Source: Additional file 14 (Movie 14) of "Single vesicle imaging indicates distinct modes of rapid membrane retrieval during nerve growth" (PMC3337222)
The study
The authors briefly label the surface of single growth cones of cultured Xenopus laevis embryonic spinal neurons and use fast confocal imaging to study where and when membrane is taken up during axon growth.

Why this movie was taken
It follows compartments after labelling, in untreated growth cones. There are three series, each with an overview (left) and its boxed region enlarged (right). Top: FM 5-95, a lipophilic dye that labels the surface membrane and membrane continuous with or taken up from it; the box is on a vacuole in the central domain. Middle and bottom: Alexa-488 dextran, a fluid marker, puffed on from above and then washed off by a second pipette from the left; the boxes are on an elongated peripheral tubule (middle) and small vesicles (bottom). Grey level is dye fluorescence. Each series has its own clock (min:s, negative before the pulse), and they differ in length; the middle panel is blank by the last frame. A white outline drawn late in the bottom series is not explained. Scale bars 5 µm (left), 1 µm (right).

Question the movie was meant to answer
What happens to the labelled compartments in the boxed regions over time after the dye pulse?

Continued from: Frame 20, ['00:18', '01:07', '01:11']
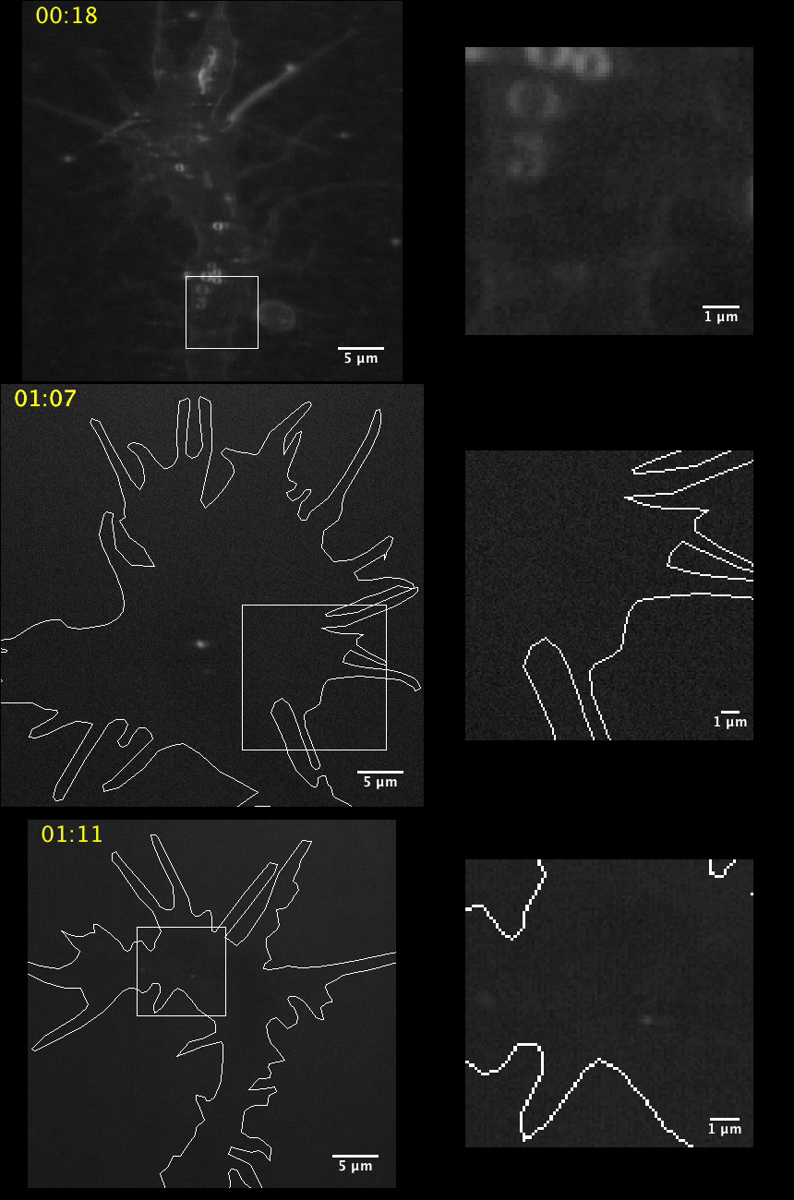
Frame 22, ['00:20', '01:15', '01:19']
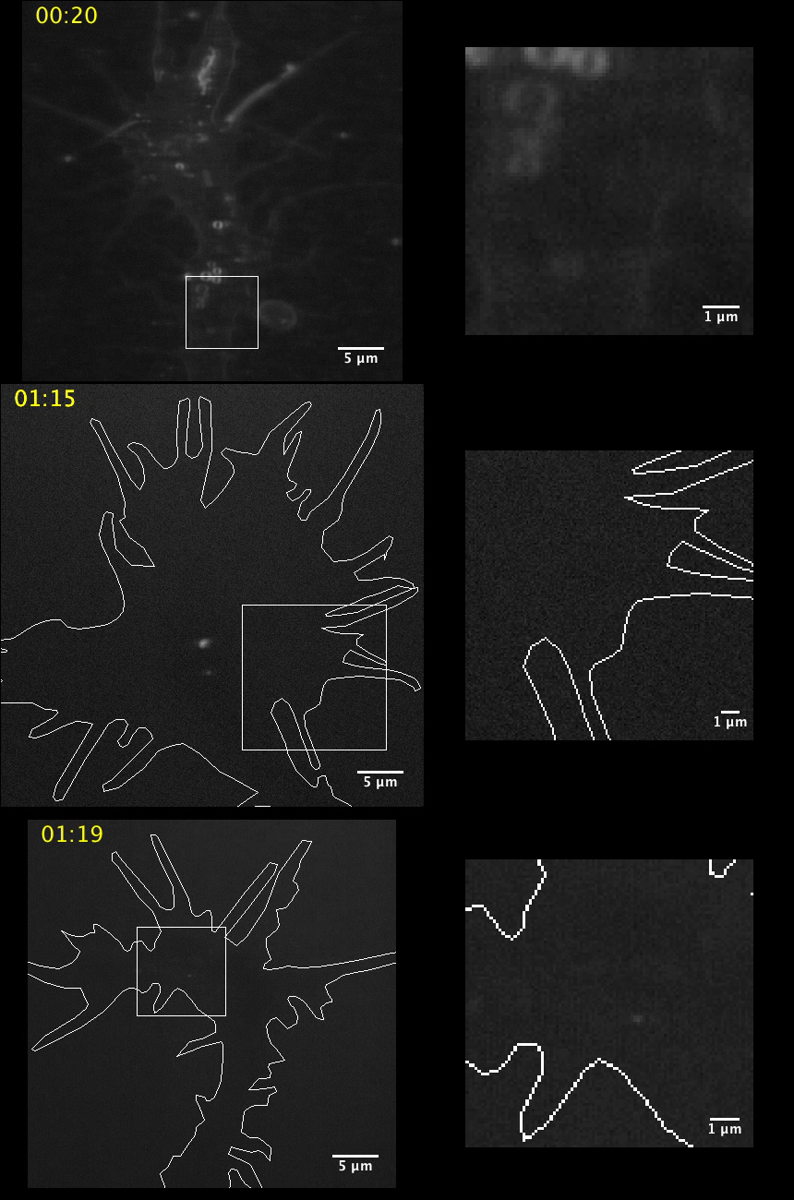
The largest FM-lined vacuole in the box gains a dye-bearing extension within about a second. It is a clean open-centred ring at 00:19, but by 00:20 membrane on one flank reaches beyond the ring toward the smaller, irregular ring beside it, so that the two look joined. The vacuole's lumen stays open and its membrane stays in place, so it is not collapsing or being cleared. The extension may be a tubule or bud pulled from the vacuole, a small compartment arriving against it, or contact between neighbours; a slight focus change that brings an underlying structure into view could look similar. Neighbouring rings at the box edge persist.

In the vesicle series, the mobile dextran punctum has stalled. After its nearly 2 µm inward run, it slips back only about 0.3 µm and then stays put to 01:19, still holding marker. Such a run and pause fits intermittent motor-driven transport better than steady flow.

The dextran tubule does not return. The pre-existing central punctum outside its box and its weaker companion both brighten, probably through small focal movements rather than new uptake.

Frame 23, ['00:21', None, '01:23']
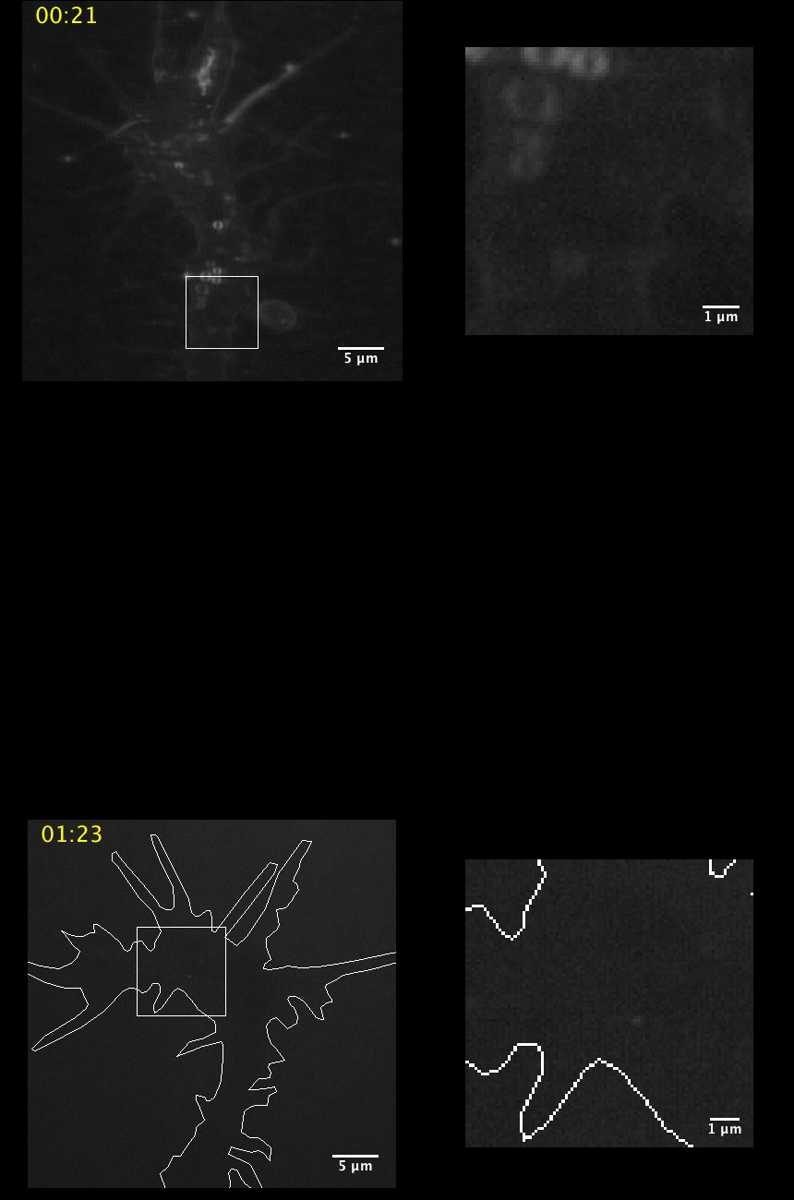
The largest FM-lined vacuole and the smaller pair beside it are separate compartments: within a second the bridge between them is no longer seen, the larger is an open-centred ring and the pair is distinct again. The ring has not fully regained its earlier form, because its flank on the side of the extension stays thickened. Dye-bearing membrane therefore seems to remain against the vacuole, as expected if an extension had shortened or a small compartment were lying there, although focus could still influence how it looks. The vacuoles have lasted about 19 seconds with little net movement, losing label gradually. Whether they have sealed remains unresolved, since FM 5-95 can also report membrane still joined to the surface.

The small dextran vesicle stays where it stalled but is about a quarter fainter. Bleaching, slight defocus or partial loss of contents could each explain this, so its fate is open.

The tubule series has ended, so its blank panel says nothing further about that compartment.

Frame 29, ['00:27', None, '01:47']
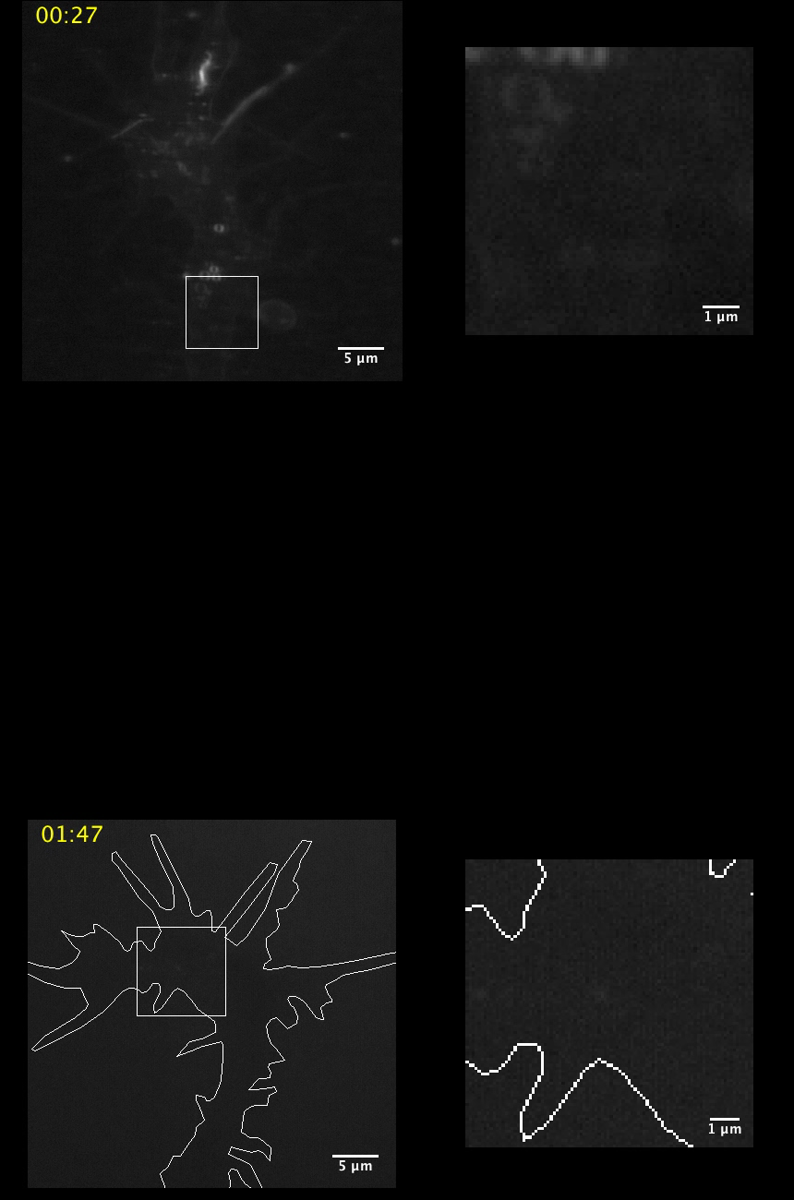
The large FM-lined vacuole outlasts another six seconds almost without moving, bringing its visible life to about 26 seconds, and the labelled patch on its flank persists. While the ring keeps fading, the patch does not, so by 00:27 it is nearly as bright as the ring, roughly 1 µm from the ring's centre. This lasting change fits a bud, a short tubule or a small docked compartment better than a passing focus flicker, though which it is cannot be told. Since 00:08 the ring has lost about 70% of its label, much like the surface membrane of a filopodium, whereas the rings at the box edge have lost only about 40%. The edge vacuoles may be the better sealed, but depth or bleaching differences would look similar.

Near the front of the same growth cone, a beaded streak of dye-bearing membrane becomes more compact and about 40% brighter while most surface label fades. Membrane may be folding or compartments clustering there; focus may contribute.

In the vesicle series, the stalled vesicle can still be followed as a dim signal, stays near its stall until about 01:31, then drifts back toward the lateral lobe, about 1.5 µm in all by 01:47. This fits bidirectional transport or loose confinement, but the signal is too weak to say how much dextran remains.

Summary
The growth cone takes surface membrane and fluid into compartments of different shapes and fates. FM 5-95 marked the plasma membrane by 00:01, when vacuoles about 1 µm across were already faintly outlined; they were clear rings by 00:02. This speed suggests that many were already open to the surface, though very rapid uptake remains possible. They stayed nearly in place to the end (00:28), fading gradually, and the largest in the box gained a lasting labelled patch on one flank from 00:20.

Washout of dextran revealed a peripheral tubule about 5 µm long at the base of a filopodium by 00:15. It kept its marker as the bath cleared, left the margin and moved about 3 µm toward the central domain between 00:19 and 00:35, so it had probably sealed. It then slowed, and its signal, undiminished until then, vanished along its whole length between 00:47 and 00:51.

In the third growth cone, a curved compartment lost nearly all its signal between 00:15 and 00:19, while two bright puncta, probably endocytic vesicles, lasted longer. One was gone by 00:35, the other all but gone by 00:43. A fainter punctum ran about 3 µm inward between 00:43 and 00:55, moved back and forth, stalled, drifted back toward the lobe, and could no longer be detected at 01:51.

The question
Partly answered. The boxed compartments behave differently. The FM-lined vacuole persists with little movement but dims (00:01–00:28) and changes shape on one flank (from 00:20), while a smaller doublet in the same box moves about 1 µm toward the growth cone (00:10–00:14). The dextran tubule moves inward intact (00:15–00:47), then abruptly loses its signal (00:51) and does not regain it by 01:15. The two brightest vesicles shift only locally and disappear at different times (00:31–00:43); a fainter one moves in both directions.

The movie shows position and label over time clearly. It does not show why label is lost: fusion with the surface, rupture, bleaching or movement out of focus remain possible to different degrees. Nor does it prove that the vacuoles sealed: the boxed one lost label about as fast as filopodial membrane, its neighbours more slowly. Each series comes from one cell.

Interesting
1. The tubule empties along its whole length within four seconds, after at least 32 s of retention with no decline. It may have fused with the surface, returning fluid and membrane; moderately likely, since its signal never returned and nearby puncta stayed in focus. Fast volumetric imaging of dextran with a membrane marker would separate fusion from focus loss and rupture.

2. The tubule slows from about 0.2 to at most 0.1 µm/s while its hook opens and it becomes wavy. The later pace is close to retrograde flow in other growth cones, 4.5–5 µm/min (PMC10875621, PMC6225807), so its driving force may change from motor pulling to actin flow. The slowing is clear, the cause a guess. Imaging it with labelled actin and microtubules, and inhibiting dynein or myosin II acutely, would test this.

3. Near the front of the FM-labelled growth cone, a beaded streak of membrane (00:20) becomes compact and about 40% brighter by 00:27 as most surface label fades. Membrane may be folding, or compartments gathering; the authors' Movie 1 shows retrieval at dorsal ridges of growth cones, but whether this streak is one is unknown. Its brightness also fluctuated earlier, so focus may contribute. Volumetric imaging with a dextran co-pulse, then correlative electron microscopy, would show whether these are folds or closed compartments.

